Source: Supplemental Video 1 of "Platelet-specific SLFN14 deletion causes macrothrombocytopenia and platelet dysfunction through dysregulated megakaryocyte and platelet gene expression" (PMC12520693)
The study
The authors delete Slfn14, an endoribonuclease gene, in mouse megakaryocytes and platelets using PF4-Cre and floxed alleles, and test what this does to platelet number, platelet function, bleeding and clotting. Patients with SLFN14 mutations are also studied.

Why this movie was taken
It is an example from the in vivo thrombosis assay, in which arterioles of the cremaster muscle of living male mice are injured with a laser. According to the figure legend, Video 1 is the control genotype, Slfn14+/+ PF4-Cre (normal Slfn14, Cre present), and Video 2 the homozygous deletion; the frames carry no genotype label. It is a single panel: greyscale is brightfield, and green is DyLight488-conjugated anti-GPIbβ antibody, injected beforehand to label platelets. The printed clock runs from 0 to 179.7 s, about 0.49 s per distinct frame. The moment and site of injury are not marked, and there is no scale bar in the frames.

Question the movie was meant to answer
After laser injury of an arteriole in a control mouse, where and when do labelled platelets accumulate, if at all, and how does the signal change over about 3 min?

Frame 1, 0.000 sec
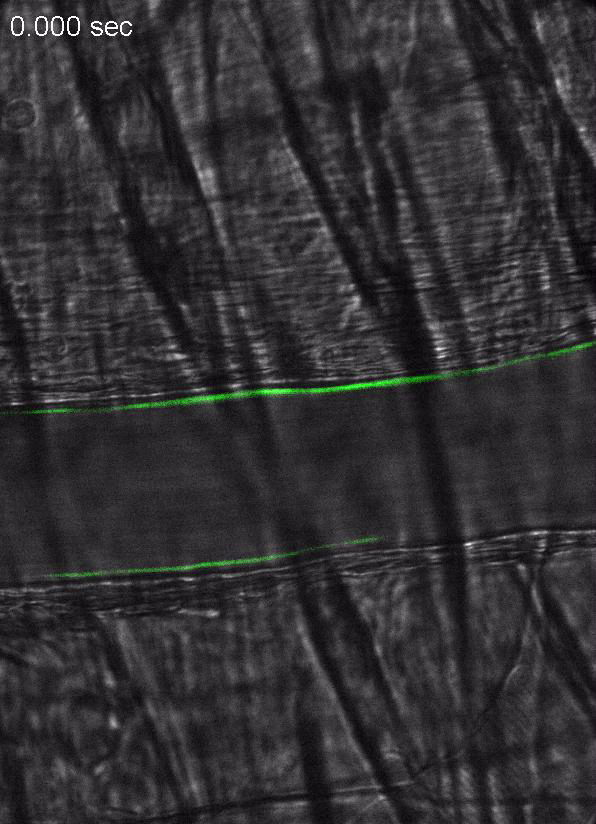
This is a living arteriole running through the cremaster, a thin sheet of striated muscle. Endothelium lines the vessel, and smooth muscle and connective tissue wrap it. Healthy endothelium keeps platelets quiescent, with nitric oxide and prostacyclin among its signals. In other work, laser injury to this wall activates endothelium and generates thrombin, and exposed matrix and von Willebrand factor can contribute. Platelets are captured partly through GPIb-IX-V, the complex containing GPIbβ, then by integrins, and released ADP and thromboxane recruit more. The assay asks how well platelets with normal Slfn14 make this switch and how long the plug lasts, as the baseline for the knockout.

At time zero the arteriole is open and holds no thrombus: its lumen is a smooth, featureless band, probably because red cells flow too fast to resolve in one exposure. Anti-GPIbβ signal lies in thin lines just inside both walls, continuous along one and partial along the other, with no mound projecting into the blood. This fits margination, in which red cells crowd the centre and push platelets into the plasma layer at the wall, where they blur into streaks. A thin film of adherent platelets or wall-bound antibody could look similar. Nothing here shows where the injury is, or whether it has already been made.

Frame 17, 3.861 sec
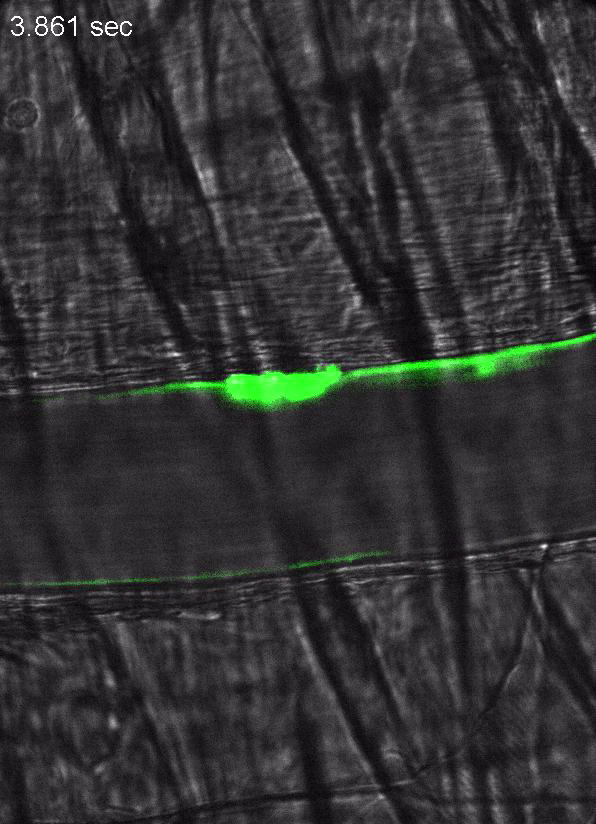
Platelets are now capturing onto one short stretch of wall and onto each other, which places the injury there. At 2.457 s that wall still carries only its thin anti-GPIbβ line. By 2.808 s small clusters sit on it, and about a second later they have become a lobed mound projecting into the blood. So fast a build-up fits GPIb tethering and integrin-mediated cohesion of platelets already flowing past, probably driven by local thrombin and ADP. Three small clumps also touch the opposite wall at 3.159 s but are gone by 3.861 s, so only the injured side holds what it catches.

To one side of the mound, diffuse signal and a small clump spread along the same wall. These may be loosely held or shed platelets carried downstream, but flow direction isn't resolved. The thin wall lines vary between frames, favouring moving marginated platelets over a fixed film.

The lumen has also widened by more than a tenth, in the same 0.35 s step in which the first clusters appear, while the muscle jolts sideways and returns. The laser pulse therefore probably fell between 2.457 and 2.808 s. Nitric oxide acting through smooth muscle is normally slower: in mouse cremaster arterioles cGMP takes roughly 15 s to peak after nitric oxide [PMC13616743]. A mechanical effect of the pulse, or a small change in the plane imaged, is likelier.

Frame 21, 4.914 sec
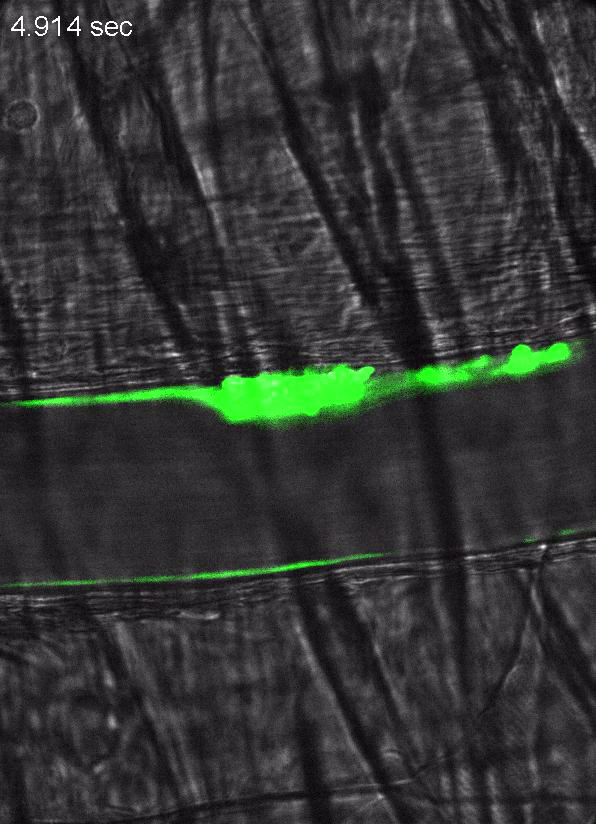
Platelets are being recruited faster than flow removes them, so the thrombus both thickens and lengthens. In about a second it goes from roughly a sixth to a quarter of the way across the lumen in this plane. Its far end advances along the wall toward the scattered clumps, while its near edge barely moves.

This asymmetry suggests that blood flows from the near edge toward the clumps. The marginated platelet stream also seems to lift off the wall and bend over the near edge, and a clump beyond the thrombus appears to shift step by step farther away, though sampling can't prove it is the same clump. Downstream, the continuous wall line has broken into separate clumps and haze. These are probably loosely held platelets rolling or shed from the growing mass, some perhaps re-adhering where ADP, thromboxane and thrombin wash past. Slower flow in the lee of the mound could help them settle.

The opposite wall only flickers, and the lumen stays open.

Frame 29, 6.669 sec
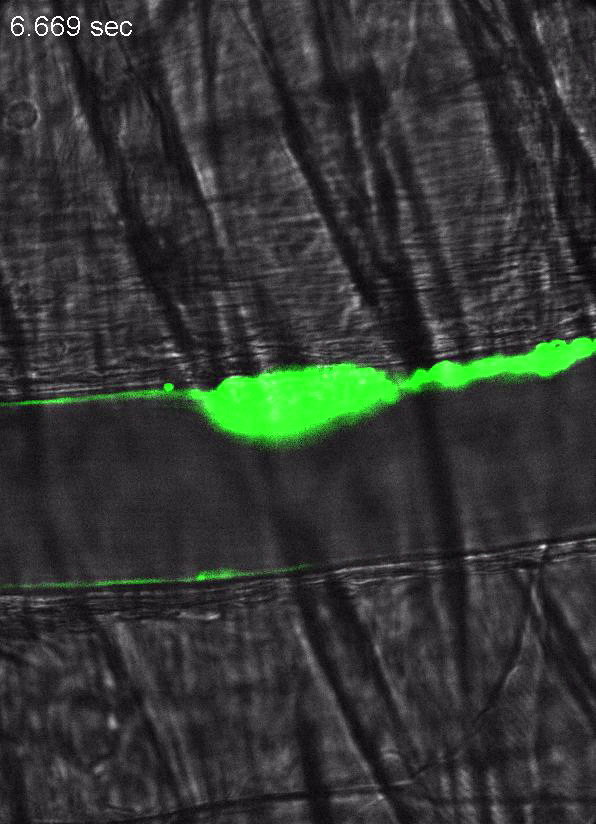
Platelet capture still outpaces loss, and the thrombus is taking on a shape that flow would favour. In under two seconds it grows to about a third of the way across the lumen. Its blood-facing surface changes from a blocky ledge to a smooth dome, thickest toward the incoming stream and tapering away from it. Most new platelets probably stick where the marginated stream strikes the mound, while drag sweeps weakly bonded ones along its blurred outer edge into the tail.

The near edge has now crept upstream too, so its earlier stillness was brief. A separate small platelet or cluster sits on the wall just ahead of it.

Downstream, the scattered clumps have filled into an almost continuous beaded band, joined to the thrombus by a thin neck. Shed platelets re-adhering, or direct capture on endothelium activated by agonists washing down, could both explain this. The opposite wall shows small spots that change place, consistent with passing or briefly tethered platelets. Signal saturation hides how tightly the core is packed.

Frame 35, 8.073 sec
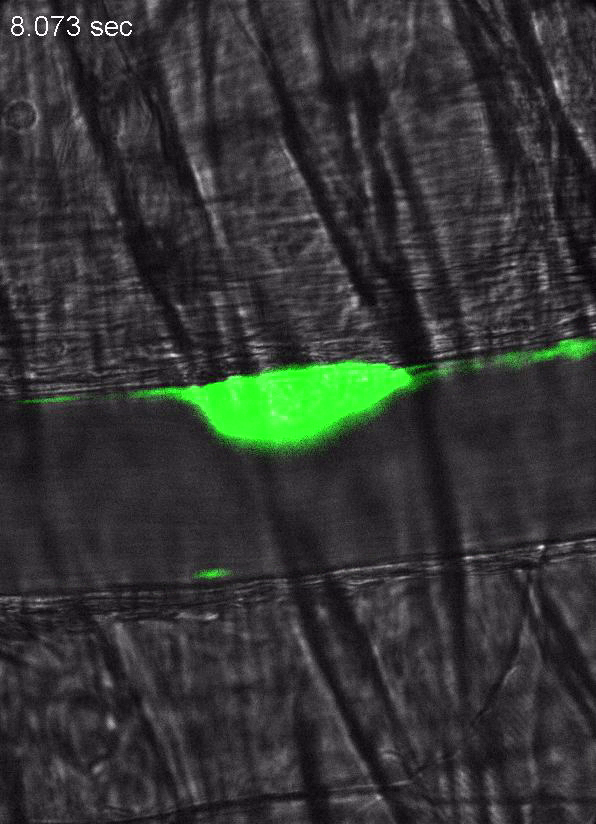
The wall-anchored thrombus holds together while blood flow clears the platelets gathered downstream, so the two populations differ in how firmly they are attached. The band beyond the thrombus first notches, then loses its far part, leaving a two-lobed clump that is also gone within another third of a second. Only haze and a small distant patch of anti-GPIbβ signal remain. This corrects the last note's suggestion of adhesion there: most of these platelets were loosely held or in transit, and their far-end-first loss further supports flow away from the thrombus. Thin streaks trailing from its tip suggest that shedding continues.

The main mass still thickens, from about 33% to 37% of the lumen, and extends slightly at both ends. It grows about half as fast as before, so loss is catching up with capture. Integrin cross-linking and local thrombin probably stabilize it, though neither is labelled. Across the lumen, a small spot on the wall lies a little farther downstream at 8.07 s than at 7.72 s. That slow creep is what a platelet briefly tethered and rolling through GPIb would do, and it agrees with the inferred flow direction; a second thrombus would stay and grow.

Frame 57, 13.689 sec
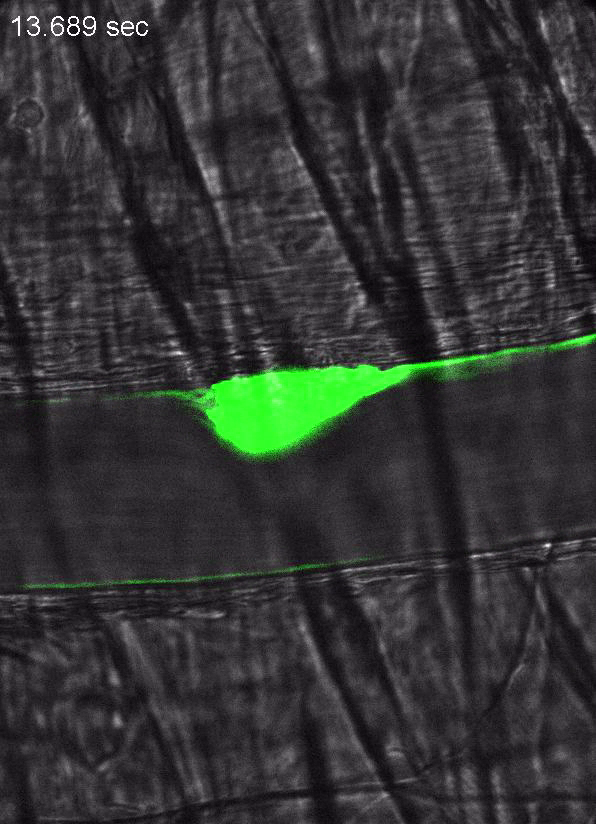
The thrombus is now near steady state: its anchored mass holds at about two-fifths of the lumen depth, while platelets keep joining and leaving its downstream side. By 9.8 s a thick segment extends the mass along the wall, but it is gone 0.7 s later. A longer, continuous tail forms by 11.6 s, then thins to a narrow wall line by 13.7 s. This repeated filling and clearing supports weak, reversible attachment in the lee, probably with little thrombin-driven stabilization there. Pulsatile flow, undersampled here, could also contribute.

The mass is also being remodelled. Its crest now lies farther upstream, above a steeper front and a longer downstream slope, so flow is probably pruning the rear while marginated platelets add near the crest. At the base of the front, the edge has drawn back slightly and become ragged with small gaps, suggesting loosely packed or detaching platelets there. The opposite wall still shows only its intermittent thin line, so firm accumulation remains confined to one site.

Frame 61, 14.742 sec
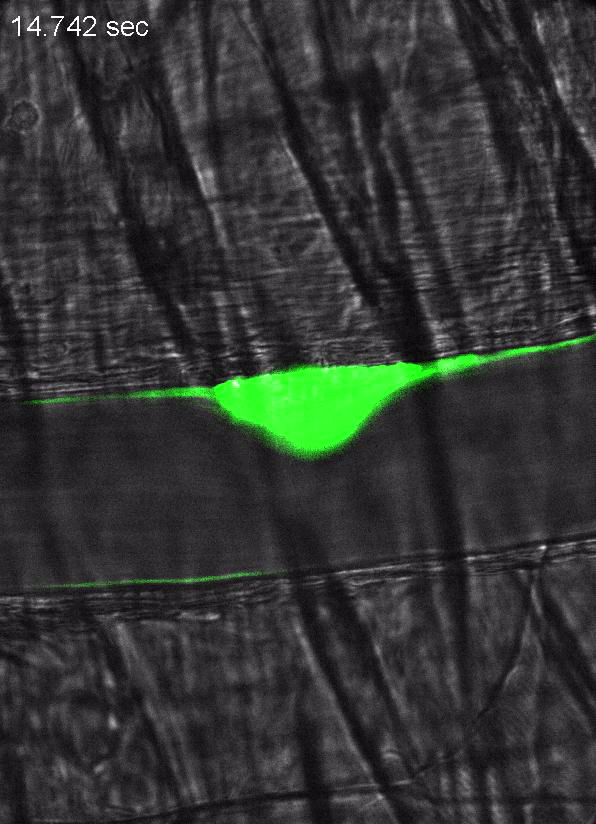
The thrombus behaves as a soft, deformable mass held at its base: its outer platelets have moved downstream while its upstream foot and wall contact stay nearly fixed. At 14.04 s the crest is still in its upstream position. By 14.74 s it lies about a quarter of the thrombus length farther along, at the same depth, with a gentler front and a steeper rear. Drag probably sheared weakly cohesive outer platelets over a firmer base. Loss from the front with capture behind could look the same, and a pulse of flow could bend the mass reversibly. The surrounding muscle barely moves, so tissue motion isn't the cause.

This weakens the last note's view that pruning of the rear and capture near the crest had set a lasting shape. The tail again fills into a wedge, then narrows to a neck with a small downstream swelling. The ragged upstream foot is now smooth, so its loosening was brief. Overall depth hasn't changed.

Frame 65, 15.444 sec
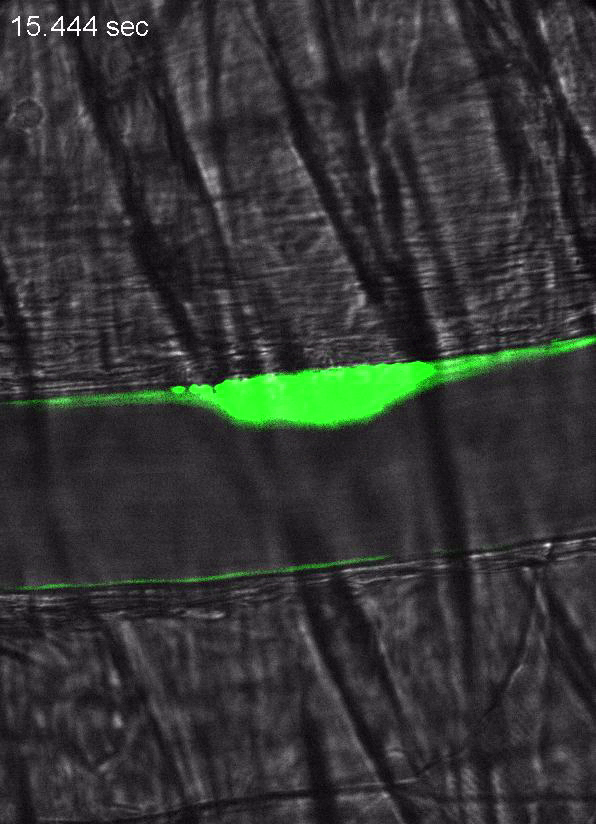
The thrombus has shed its outer platelets while its base holds. Within 0.35 s the downstream-shifted crest disappears and depth falls from about two-fifths of the lumen to a little over a quarter, then stays there. This favours shear failure over the reversible bending considered in the last note, because the crest did not spring back. Drag is greatest on the part projecting farthest into the stream, and platelets there have probably bonded most recently and weakly.

The upstream shoulder barely changes and the rear slope fills out a little, so some platelets may have slid backward rather than leaving. The whole loss exceeds this gain in this plane. A broader, streaked wake now trails along the downstream wall, consistent with shed platelets passing.

Meanwhile, a short row of sharp, rounded spots appears on the wall just ahead of the foot, beside the blurred marginated stream. These are probably single platelets or tiny clusters tethering there, extending the adhesive zone upstream.

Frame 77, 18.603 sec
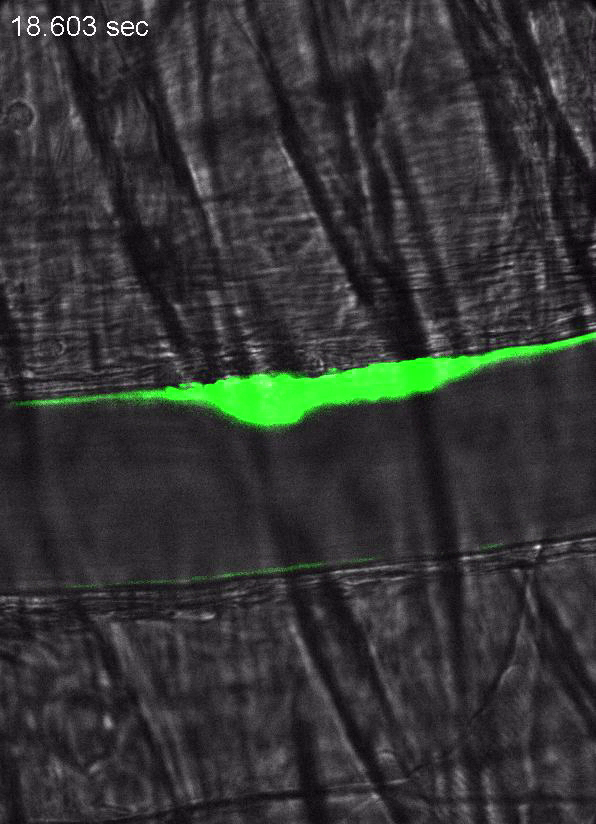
The thrombus loses weakly held platelets from its rear while recruiting new ones at its front. By 16.15 s its downstream half has thinned by about a fifth, just as a thick band of anti-GPIbβ signal stretches along the wall beyond it. The band narrows to a thin line by 17.2 s. This order suggests that platelets peeled off the rear and streamed away, so the fuller rear slope in the last note was not a lasting gain.

The upstream shoulder holds its depth, then rises from about 23% to 27% of the lumen as a narrow peak by 17.2 s, so platelets are being added there. The peak then creeps downstream and blunts into a rounded bump by 18.6 s. The surrounding muscle drifts slightly the other way, so the crest's movement isn't tissue motion. Drag is probably pushing loosely cohesive outer platelets over the base, more gradually than before.

The tethered spots ahead of the foot have merged into it, consistent with stable capture there and real upstream growth. The tail has refilled, so shedding and transient attachment probably continue.

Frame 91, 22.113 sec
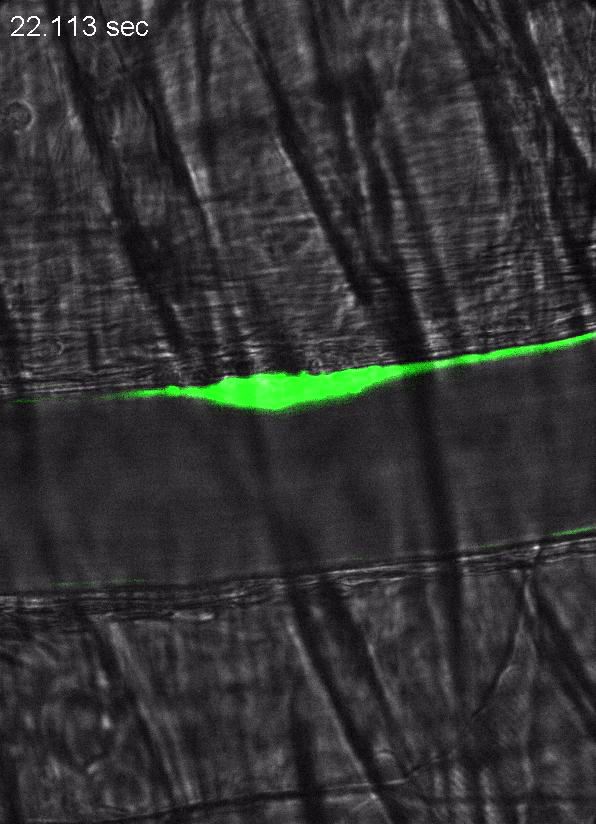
Platelet loss now exceeds capture, and the thrombus is reduced to a smaller mass anchored at the injury. Its outer layer left in two steps. By 19.66 s the upstream crest has flattened and a second hump appears downstream, as if weakly bonded platelets slid along the surface or rear. Within another 0.7 s that hump is gone, leaving a dimmer, tapering tail that narrows to a wall line by 21.4 s.

The remaining mound then changes little for almost two seconds. It reaches slightly under a fifth of the way across the lumen, and its peak sits where the lost crest stood. In other work, laser-induced thrombi have a packed, thrombin-activated core under a looser, ADP-dependent shell. This pattern fits that model, though activation isn't labelled here.

The upstream foot and a small knob ahead of it stay put, supporting firm attachment there. The net shrinkage shows that the earlier steady state was temporary.

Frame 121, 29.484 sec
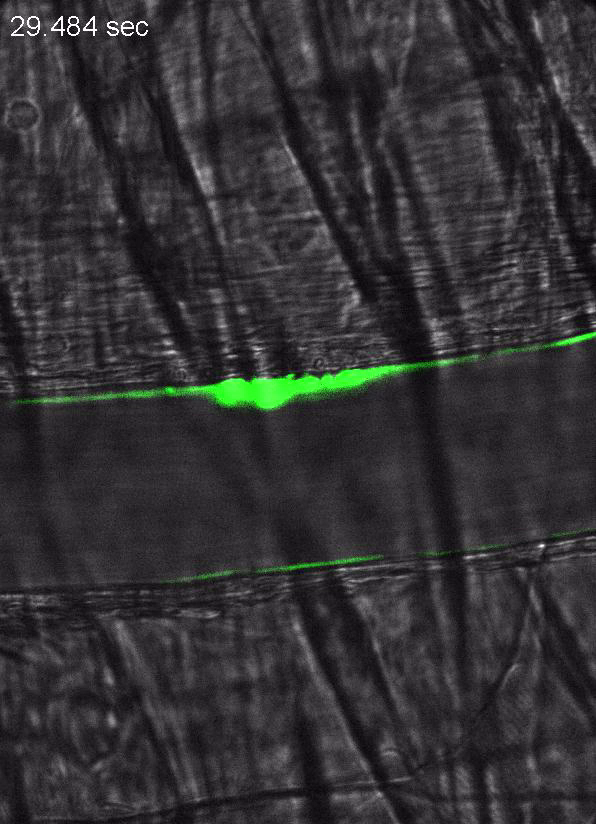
Capture and shedding continue around the anchored mass, but each regrowth is now small and short-lived, so the thrombus ends with a thinner rear and less total platelet signal. Platelets first rebuild a crest at the upstream shoulder by 24.6 to 25.3 s. By 27 s it has moved a little downstream and reaches about a fifth of the way across the lumen. It then shifts farther downstream by about a quarter of the lumen width in a third of a second, and by 27.7 s it is gone, leaving the mass at about a seventh of the lumen. A small bump has regrown by 29.5 s. This repeats the earlier order of capture at the front, apparent sliding, then loss, at a smaller scale, so recruiting signals such as ADP may be weakening; the movie can't show this.

The small knob ahead of the foot returns to the same place whenever it is distinguishable, supporting firm attachment. The thinned downstream part has a serrated wall-side edge, perhaps individual adherent platelets left as looser ones departed. Its tail, thick and then clumped, is a broken wall line at the end, perhaps only a lull in shedding. The opposite wall's line comes and goes from one frame to the next without a mound, consistent with marginated flow.

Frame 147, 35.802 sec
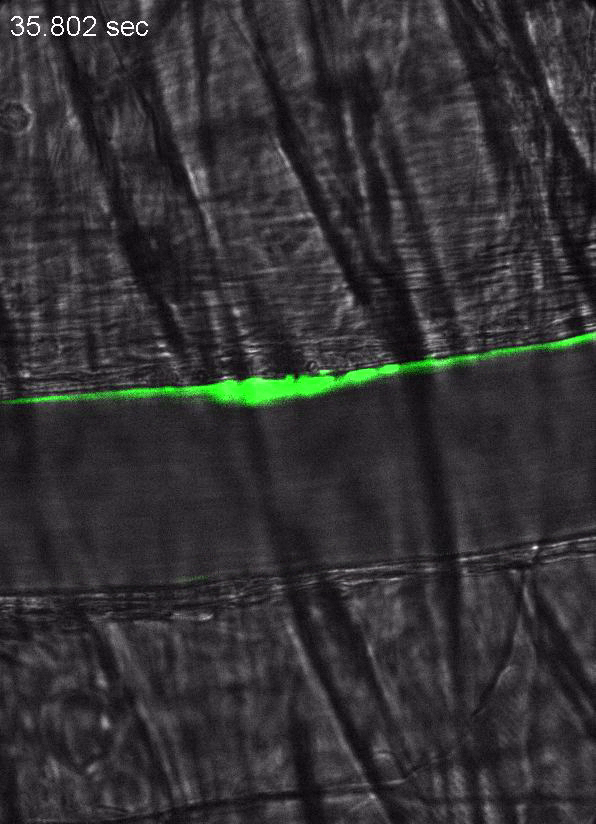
The thrombus runs through another cycle of capture, sliding and loss without net growth, so its anchored base outlasts each new outer layer. The old crest flattens, then platelets form a new one farther upstream by 31.2 s. It creeps downstream through 33.3 s, reaching a little under a fifth of the way across the lumen, and is gone by 34.7 s. The muscle drifts slightly the opposite way, so tissue motion can't explain this. Recruitment therefore persists, but drag probably removes new platelets before firm bonds form.

The tail refills early into a thick, smooth band, so the broken line at the end of the last note was only a lull. As it thins again, small knobs reappear along its wall-side edge, consistent with some adherent platelets remaining.

The wall line upstream, where shed platelets can't supply it, flickers between bright and nearly absent within a frame or two, with no lasting gain; so does the opposite wall's. The two flicker independently of each other and of tissue movement, which fits passing groups of marginated platelets better than new adhesion or a focus change.

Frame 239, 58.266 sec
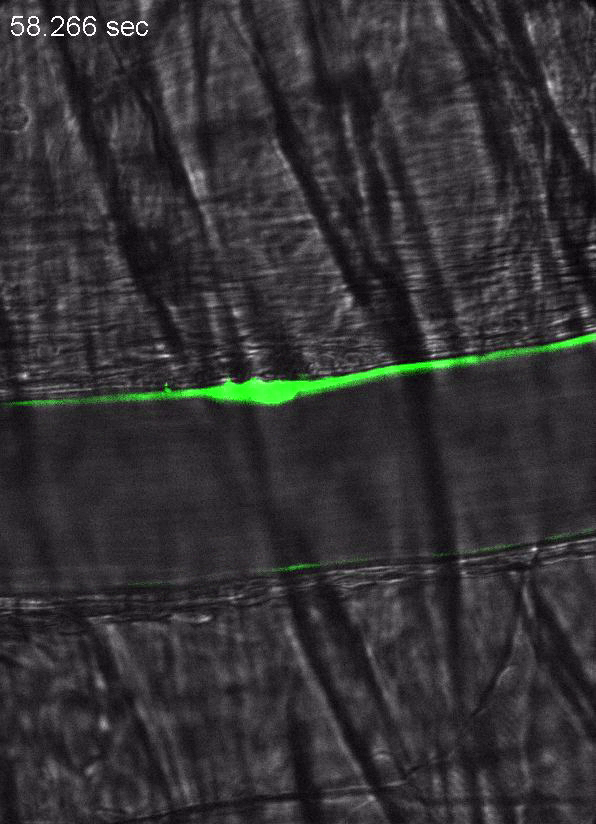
The thrombus has settled into a low-level balance of capture and loss: it neither occludes the arteriole nor disappears, but becomes shorter and more compact. It first flattens to its thinnest at 43.2 s. A short mound remains on the injured wall at 47 s and thickens again by 50.9 s, with its crest shifting downstream. By 58.3 s it reaches about a seventh of the way across the lumen, close to its starting depth. Platelets can therefore still be recruited a minute into the recording, though sampling is now too sparse to follow individual cycles.

The thick downstream part has thinned into a smooth tail and its small wall-side knobs are gone, so the firm attachment suggested there was not lasting. By contrast, the spot ahead of the foot repeatedly reappears in place, and small projections now face the wall beneath the main mass. These are probably platelets held against the injured wall, perhaps by matrix or local thrombin. The opposite wall gains only a faint, patchy line, so stable accumulation remains local.

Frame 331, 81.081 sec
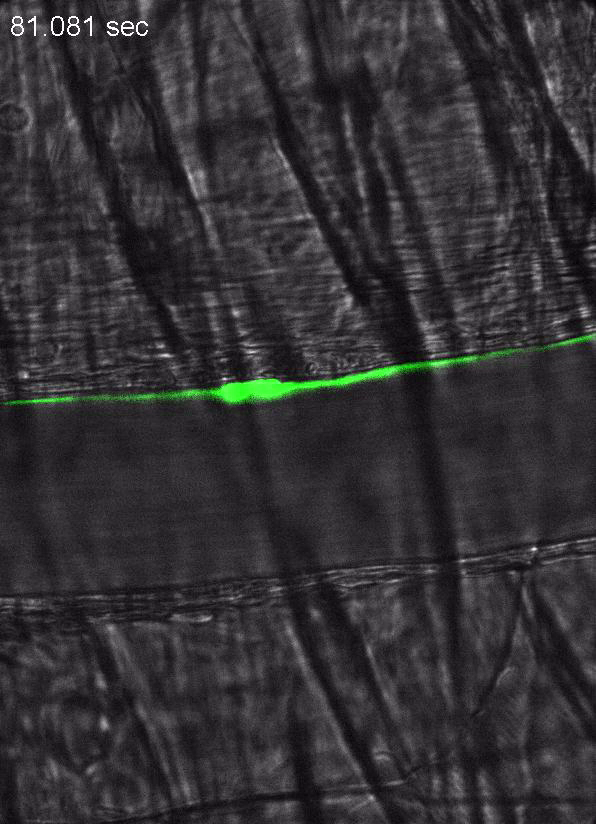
The thrombus persists as a small platelet mass at the injury, but its upstream part is no longer secure, so it becomes shorter and more compact. Platelets first spread upstream along the wall, and by 69.5 s the mass is a thin row of rounded clusters. By 73.7 s the front cluster has thinned and a thicker mound has formed downstream. By 81.1 s a blunt, two-lobed mass remains, about an eighth of the lumen deep, its upstream edge drawn back while its downstream shoulder stays nearly fixed.

Front platelets may have been shed or pushed against the mass. In other work, activated platelets also pull thrombi tighter by actomyosin contraction, but shape alone can't show that here. The isolated spot ahead of the foot and the projections toward the wall have disappeared, so the firm attachment suggested earlier may not have lasted, although small focus changes could hide them.

The opposite wall's line comes and goes without a mound, consistent with passing platelets. The arteriole stays open.

